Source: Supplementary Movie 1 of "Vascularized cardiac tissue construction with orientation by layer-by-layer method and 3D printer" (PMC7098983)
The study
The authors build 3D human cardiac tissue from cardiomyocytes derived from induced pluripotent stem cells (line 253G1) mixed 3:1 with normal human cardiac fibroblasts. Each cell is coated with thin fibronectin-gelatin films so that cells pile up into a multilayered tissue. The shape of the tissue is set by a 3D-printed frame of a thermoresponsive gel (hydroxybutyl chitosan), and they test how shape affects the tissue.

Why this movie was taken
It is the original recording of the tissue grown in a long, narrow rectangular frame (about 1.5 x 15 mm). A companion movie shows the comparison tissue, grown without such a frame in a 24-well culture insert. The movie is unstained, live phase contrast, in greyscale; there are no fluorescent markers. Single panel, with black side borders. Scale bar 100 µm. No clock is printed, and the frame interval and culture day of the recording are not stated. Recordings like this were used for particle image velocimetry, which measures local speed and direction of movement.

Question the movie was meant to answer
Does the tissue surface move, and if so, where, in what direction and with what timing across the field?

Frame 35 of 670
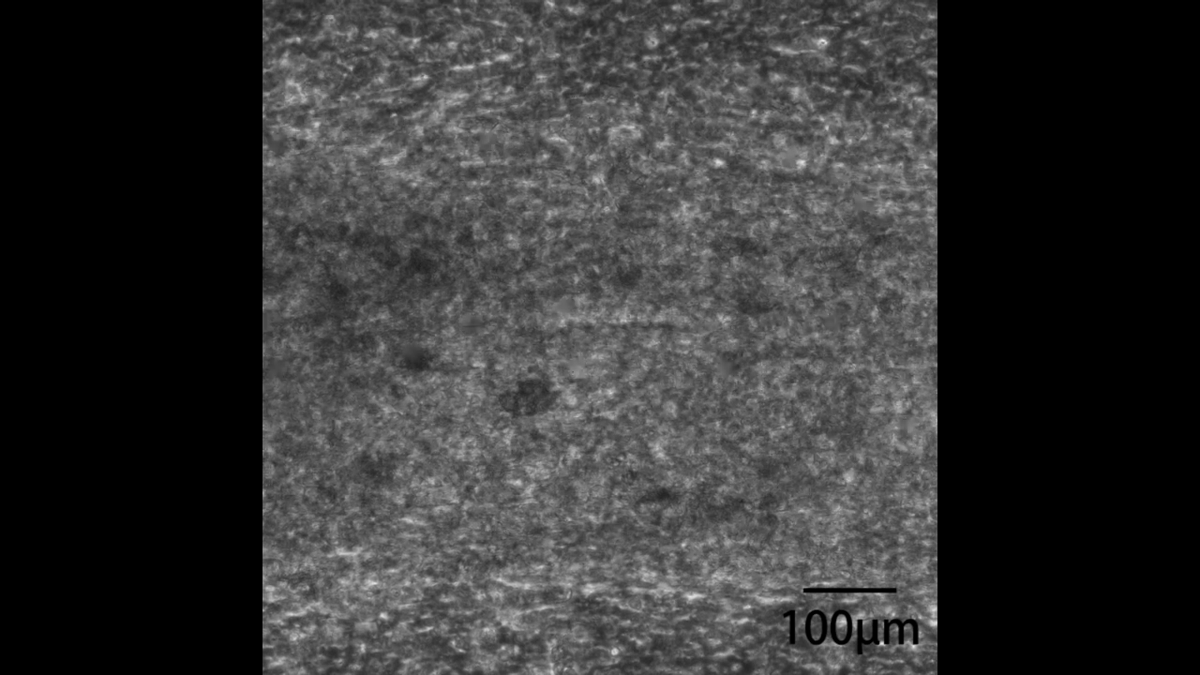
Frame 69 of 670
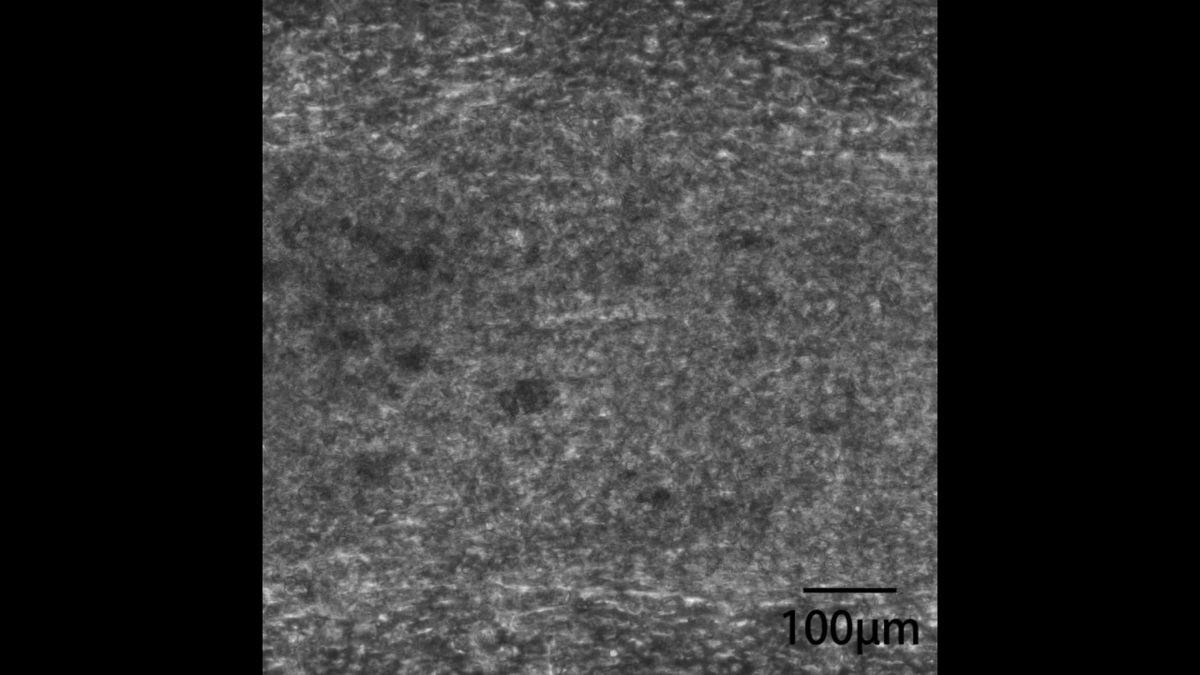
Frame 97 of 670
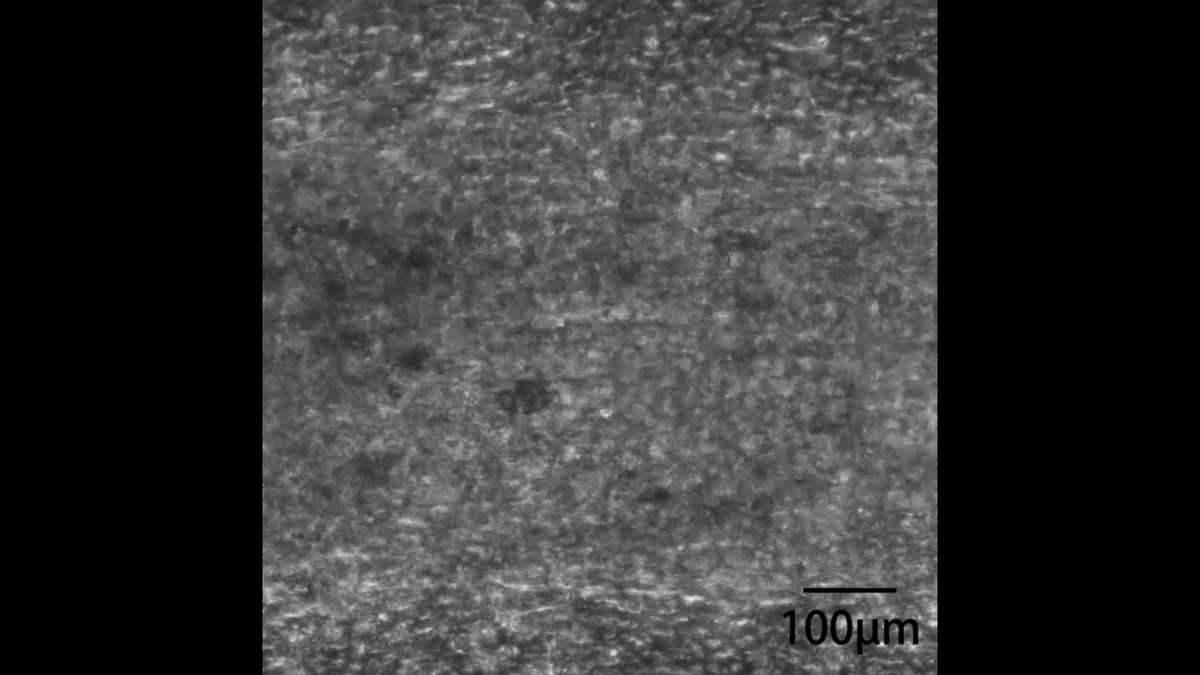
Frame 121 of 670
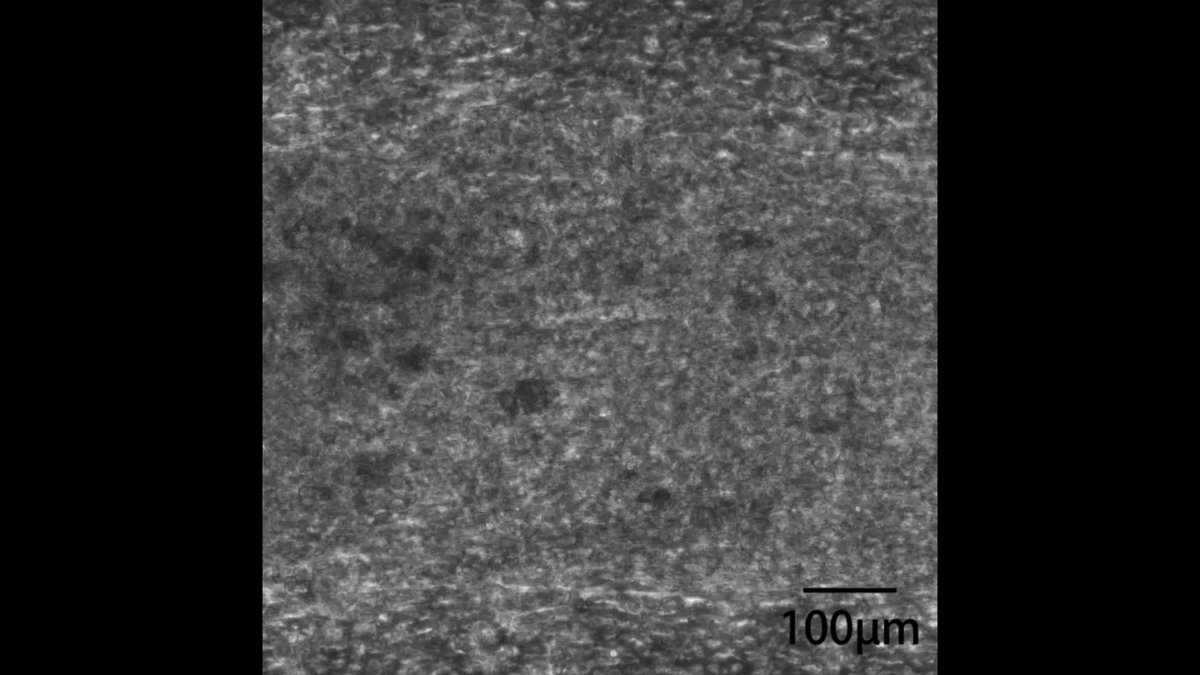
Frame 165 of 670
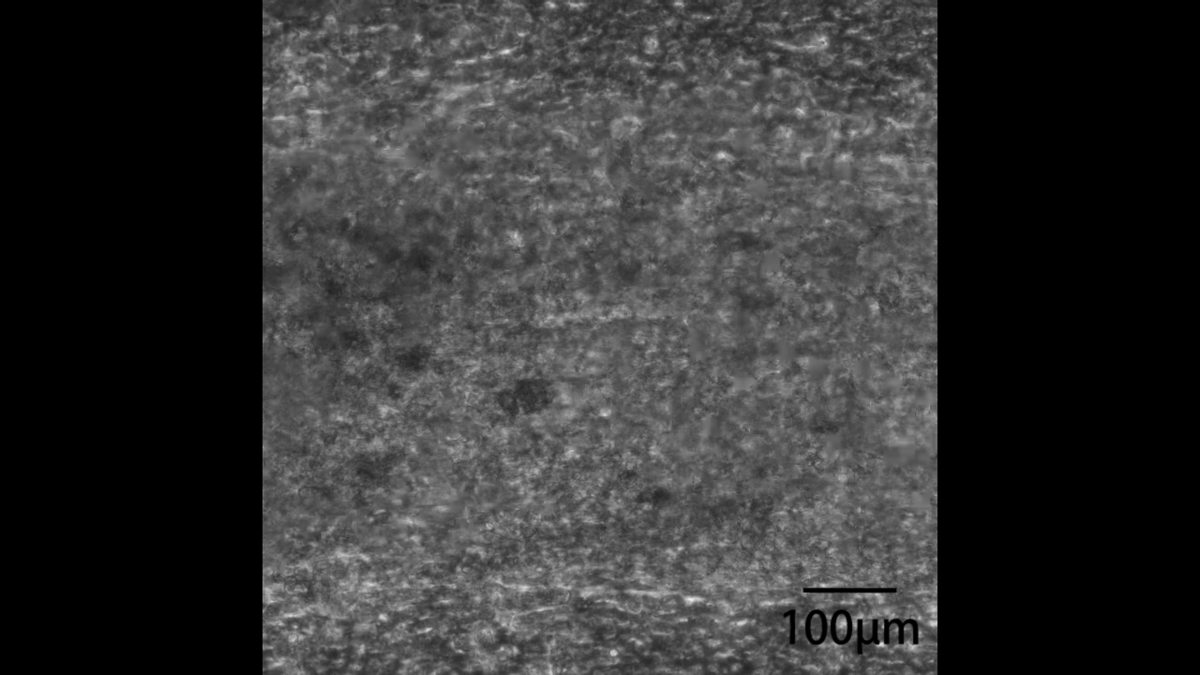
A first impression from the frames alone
Shortening runs mainly across the visible streaks rather than along them. Seen: in every beat the two sides converge across the streak direction, with little net shortening along it. Established: cardiomyocytes shorten along their myofibrils, so aligned tissue should shorten mainly along its fibres. Inference: the strip may be held lengthwise so that it can only narrow; the streaks may be surface fibroblasts or matrix, with force generated by differently oriented cells beneath; or the true long axis of the frame may not be the one presumed from the streaks, in which case the beat would run along the frame and the surface streaks across it. Each alternative changes the conclusion about how frame shape directs the beat.

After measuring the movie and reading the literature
Heart tissue strip narrows across its visible streaks
In 10 of 10 beats of one filmed field, the middle of a lab-grown human heart-tissue strip got about 2.5% narrower across its faint streaks and only about 0.4 to 1.4% shorter along them, while the more strongly streaked edges were stretched sideways.

The mechanism cannot be tested here: sarcomere direction through the depth of this field, the identity of the edge cells and the field's position in the frame are all unknown. What can be measured is how the tissue deforms, in one tissue and one field.

When heart muscle cells are lined up, contraction should shorten the tissue along that line. Here it mostly does not. In 10 of 10 beats the interior narrows by 2.4-2.6% across the streaks and shortens only about 0.4% along them. Block matching gives the same cross value, but lengthwise shortening rises from 0.55% to 1.35% as matches are selected more strictly, so the ratio is somewhere between 2 and 6. Imposed strains were recovered accurately and resting frames gave almost zero. The unframed control beats without coherent net strain.

The first reader's description needs correcting. The shortening axis is tilted about 20 degrees from crosswise, because the upper part slides left and the lower part right. The most clearly streaked regions do not narrow: both flanks are stretched sideways, by about 4% and 2%, in all ten beats. The interior that narrows is only weakly streaked (coherence 0.11-0.16 against 0.25-0.35). Its small lengthwise strain averages patches of both signs and comes late, peaking as the narrowing already relaxes.

The paper's supplementary figures show, in other specimens, a long thin tissue with a troponin-rich core, troponin-poor margins and lengthwise fibres. The likeliest reading is that the filmed band is such a core pulling on passive margins. In a 15 mm strip with similar neighbours on either side, a 0.73 mm field need not shorten lengthwise. But restraint alone does not narrow a strip: purely lengthwise force at fixed length and constant volume predicts unchanged width (inference). Some force across the streaks, from scattered or oblique myofibrils, seems needed, unless doming inflates the apparent narrowing. Poor texture matching in the interior keeps that open.

Fig. 5a of the paper plots these velocities, including the turn from downward to rightward motion, yet the text says the tissue 'contracted in one direction'. It reports no strain in the passages read. Directional strain maps (PMC10965069) and passive regions stretched by contracting neighbours (PMC11888419) are known in engineered heart tissue. This is a new case of a known kind, useful mainly as a caution: in this tissue, faster motion and aligned actin do not demonstrate lengthwise contraction.

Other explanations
(1) Deeper myofibrils lie mainly across or obliquely; visible streaks are surface or margin fibroblasts: about 15%. For: interior coherence only 0.11-0.16, axis 20 deg off cross. Against: Figs 4 and 6 and Supp. Figs 1 and 2 show troponin-positive cells roughly lengthwise, in other specimens.
(2) Out-of-plane doming, focus or layer change inflates the narrowing: about 15%. For: interior matches fall to 0.5-0.6. Against: the sides converge about 12 um, margins stretch oppositely, all 10 beats repeat; tilt alone would need about 13 deg (inference).
(3) Uneven timing or a stronger region outside the field imposes strain and shear: about 9%. For: lengthwise shortening lags the narrowing and persists into relaxation; the field is small. Against: the cross strain, shear and margin stretch rise together.
(4) Streaks run across the frame, so the beat runs along it: about 5%. Against: two parallel streaked margins bound a band resembling the strip in Supp. Fig. 1. Field orientation was not found in the text read.
(5) Tracking or codec artefact: about 1%, by null, synthetic tests and two methods.

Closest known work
Nearest opened, method: PMC10965069, MicroBundleCompute (passages): strain along, across and shear in beating microbundles, with regions contracting or bulging in a given direction. Differs: pillar-held bundles.
Nearest opened, passive margins: PMC11888419 (passages): a non-contracting injured zone is stretched while the rest of the tissue contracts. Differs: injury-made, measured along the long axis.
PMC7098983 (source, opened): Fig. 5a plots raw velocities; no strain or axis comparison.
PMC13492994 (opened in passages): 670 microbundles; across-axis strain is defined as normal to the main axis of contraction.
PMC11653608, PMC11653763, PMC6189938 (opened in passages): aligned cardiac tissues; no cross-fibre narrowing in passages read.
PMC7487973 (search abstract only): fixed-end muscle deforms in 3D.
Left as new: only the measured strain of this one field, with narrowing across the streaks 2-6 times the shortening along them and margins stretched.

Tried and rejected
Whole-field affine fit: poor, residual about 2 px, because margins and core strain oppositely. A first time-course run returned nothing and was rerun in shorter form. My earlier statement that all strain components rise and fall together was wrong: lengthwise shortening lags. Drift or codec freezing rejected by null and synthetic tests. 'Held lengthwise so it can only narrow' rejected as sufficient alone, on mechanical grounds (inference). Uniform one-direction motion rejected: the upper band moves left and down, the lower band right. Searches for contraction across alignment in cardiac strips found no matching report among the titles and openings returned.

